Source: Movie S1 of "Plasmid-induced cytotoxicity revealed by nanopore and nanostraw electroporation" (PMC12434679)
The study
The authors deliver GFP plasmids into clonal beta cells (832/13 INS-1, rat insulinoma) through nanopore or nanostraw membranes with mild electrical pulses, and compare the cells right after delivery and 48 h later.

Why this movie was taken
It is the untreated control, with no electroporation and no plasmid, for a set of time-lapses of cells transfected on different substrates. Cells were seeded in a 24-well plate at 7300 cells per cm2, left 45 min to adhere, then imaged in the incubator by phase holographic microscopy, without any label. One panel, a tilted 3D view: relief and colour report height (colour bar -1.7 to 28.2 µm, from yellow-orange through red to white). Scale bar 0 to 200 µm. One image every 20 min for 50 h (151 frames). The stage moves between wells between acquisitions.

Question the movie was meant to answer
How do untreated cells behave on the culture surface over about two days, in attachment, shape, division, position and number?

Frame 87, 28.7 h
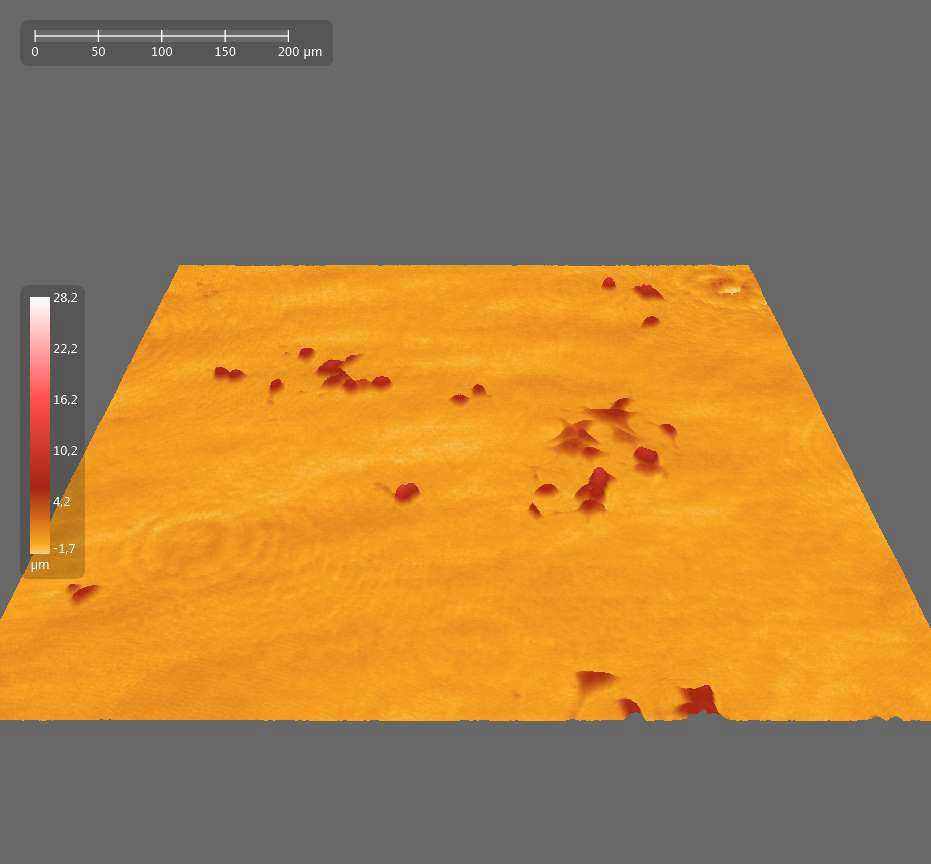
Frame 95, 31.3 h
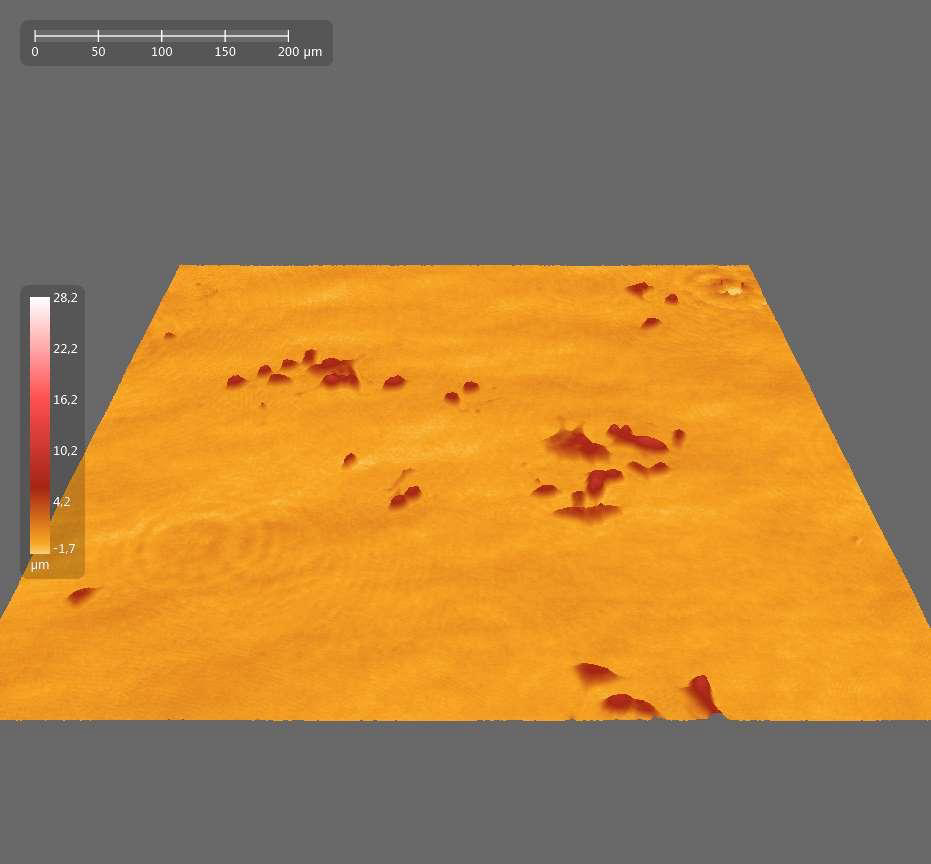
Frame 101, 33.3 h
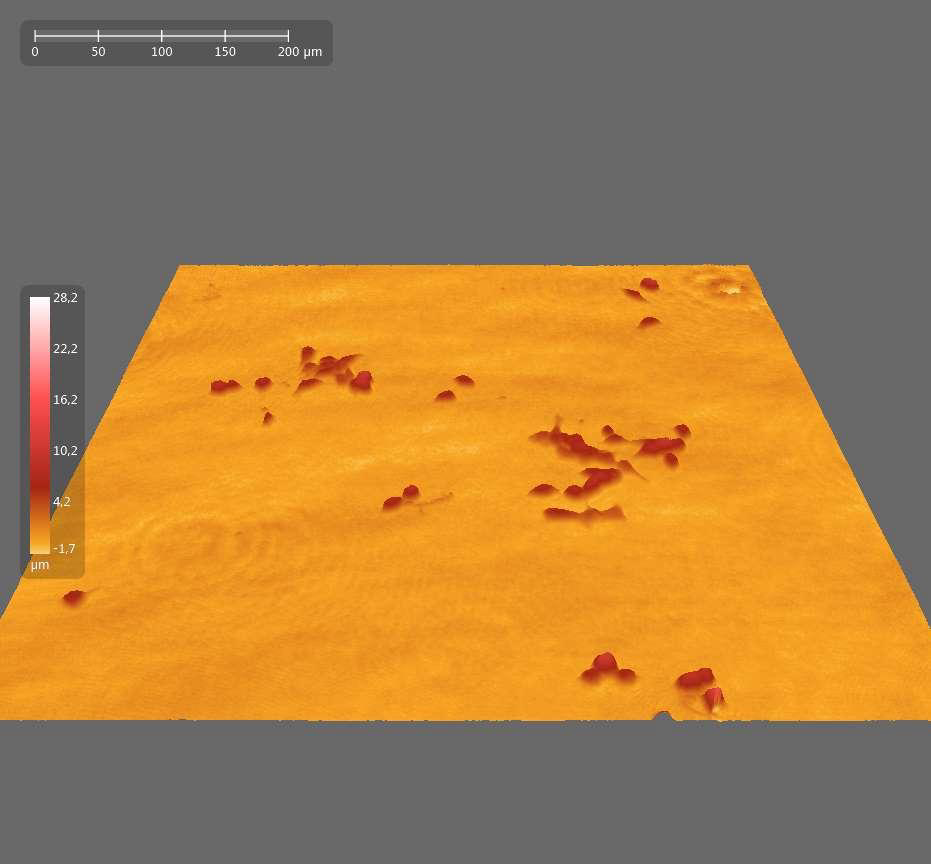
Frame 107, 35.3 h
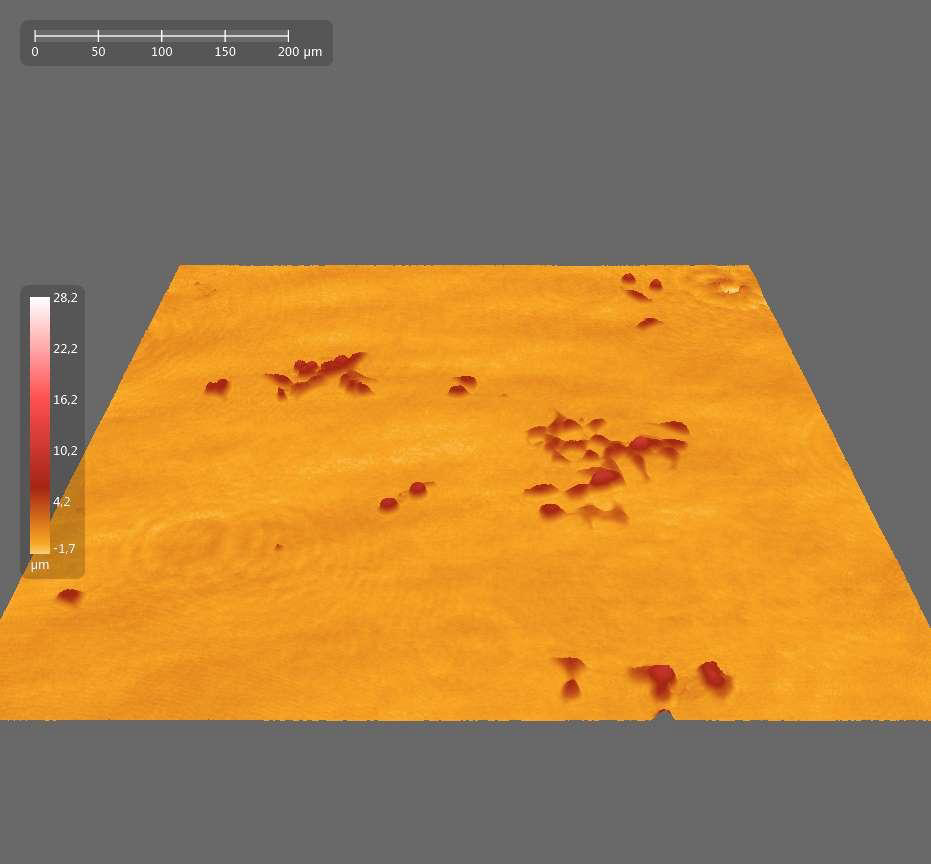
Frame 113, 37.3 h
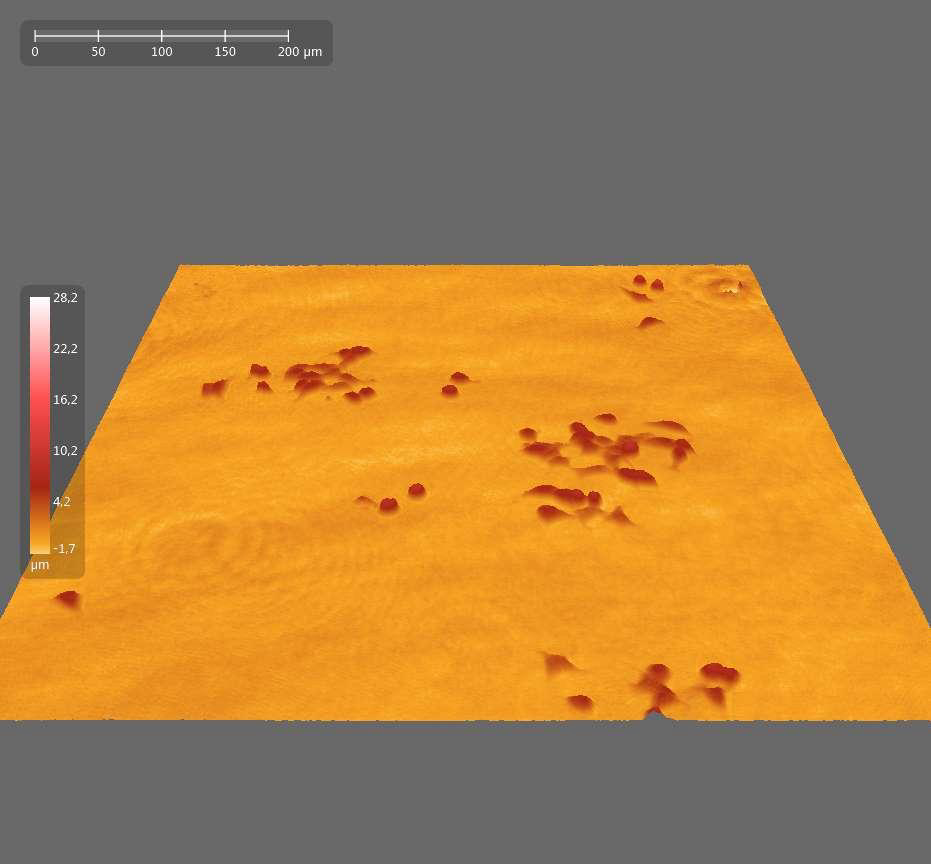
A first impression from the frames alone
First clear splits cluster near 25-28 h, and the same lineages seem to split again near 47-50 h. Seen: no split is secure in the first day. Then the strand-bearing dome (two lobes at 25.3 and from 27.0 h), a far-corner dome (26.7 h, thin bridge) and the isolated cell (two bodies by 28.3 h) become two within about three hours, far apart from one another. At 47-48.3 h one of the strand pair is two bodies. At 50.0 h one of the isolated pair is two bodies and a far-corner cell is two-lobed. Established: detachment and reseeding can delay cell-cycle entry and partly synchronise some cell types. Inference: reseeding may have left these cells partly in phase, with a cycle near 20-23 h, short for a line usually said to double in a day or more. Caveats: few lineages, late outcomes unseen, and candidate splits at about 33, 36, 42.7 and 45.3 h fall between the two clusters. It matters because a count taken at 48 h would fall close to a second wave.

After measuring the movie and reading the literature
Some beta-cell divisions cluster; waves not shown
Of eight founder cells that could be followed in an untreated dish of beta cells, three first became two bodies 25-27 hours after imaging began, and one of their daughters clearly became two again about 22 hours later, but other cells waited much longer, so division of the whole culture in waves is not shown.

What could not be tested comes first. There is one untreated movie, the reader's second cluster ends with the file, and cell-cycle stage was not measured. So neither synchrony across the culture nor its cause can be decided here.

What is seen is smaller but real. A cell seeded alone gains volume, becomes two, and its halves grow again. The strand-bearing cell goes from 1119 at 0 h to 2050-2300 by 22-25 h, and bodies of 1158 and 1211 stand apart at 31.7 h. The isolated cell reaches 2128 at 26.3 h and gives bodies of 1130 and 905. Both pairs pile back into one dome for a while before parting, so a two-lobed frame that regathers does not rule out division. A far-corner cell also becomes two at 26.7 h. That is three of eight followable founders, two with measured halving; a fourth, at 27.7 h, is unproven.

Of four daughters followed, one clearly becomes two, near 47 h. Another is two-lobed in one frame at 48.3 h and a third only in the last frame. The far-corner pairing is wrong: the cell that looks two-lobed at 50 h sat beside the 26.7 h split as a separate single body, and stayed single for some 35 h.

Against waves: four of eight founders fall outside the cluster, left-group cells give candidate splits at 32.7, 35.3, 36.7 and 43.0 h, and the count moves from 33 to 37 between 24 and 30 h but to 66 by 44 h. The count is rough, because clumps hide cells, and only the 43.0 h event shows lasting separation.

For alignment: two cluster founders start near newborn volume, and counts rise slightly at 24-26 h in s002 and s003 and after a pause near 38-44 h in three wells. Those wells were electroporated and also rise between 30 and 38 h.

My reading is ordinary cycling with a wide spread (about 70%), with partial alignment by reseeding still possible (about 20%). Correlated timing among relatives is known, and early synchrony within stromal colonies has been reported. The paper itself calls these images too sparse for quantitative use. Its 48 h count implies an average doubling near 34-35 h (my arithmetic), which would fit fast and slow cells together. Fig. S9 matches this field, so the sample is the untreated control.

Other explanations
(a) Partial alignment by reseeding, about 20%. For: the cluster itself; the strand founder and the founder of the 26.7 h split start small (879 and 1020 at 0.3 h), near newborn-daughter volumes of about 900-1200; small count rises at 24-26 h in s002 and s003 and after 44 h in three wells. Against: 4 of 8 founders outside the cluster, later left-group events, no matching step in this movie's count. Cell-cycle stage was not measured.
(b) Two-lobed bodies are touching or climbing cells. Unlikely (under 5%) for the first strand and isolated splits, where volume halves. Open for the 27.7 h cell, the 48.3 h and last-frame daughters, and the 32.7-36.7 h events; likely for the 45.3 h and near-edge 33-35 h candidates.
(c) Rendering, drift or repeated frames: no repeats or jumps. Relief and foreshortening make volumes less reliable near the far edge, which includes the far-corner cells.

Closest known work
Nearest: PMC13473582 (passages opened), time-lapse lineages of human bone marrow stromal colonies with more synchrony in early generations than a non-interacting model predicts. Same: division timing in sparse colonies. Differs: cell type, many colonies and generations, synchrony within colonies. 
PMC9822260 (passages opened): interdivision times of related cells are correlated in bacterial and mammalian datasets; could explain similar timing of sisters without culture-wide synchrony.
PMC4160194 (passages opened): holographic phase volume reports G1 or G2/M arrest in L929 cells and cites an earlier single-cell cycle length by this technique.
PMC6303304 (abstract only): cycle durations and sister correlations.
Left as new: only the timings of a few 832/13 lineages (one secure interval near 22 h, one cell single for about 35 h). Searches on reseeding synchrony and INS-1 cycle length showed no direct match in the titles and abstracts returned.

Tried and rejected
First count run returned no output; replaced by a check. The automatic split finder found the isolated 26.3 h split, the 32.7 and 43.3 h events and the late ones, missed the strand cell's 25.3 h split, and fired on clumps, merging pairs and debris; its time histogram is not used. Total volume cannot test synchrony, since growth is continuous. s005 after about 48 h dropped (background collapse). Left-group separations at 11-14 h come from clumps and were not called divisions. My own first draft was narrowed: it took the isolated daughter's last-frame lobes as a second division and 'about seven' founders; the list is eight, and only one second division is secure.

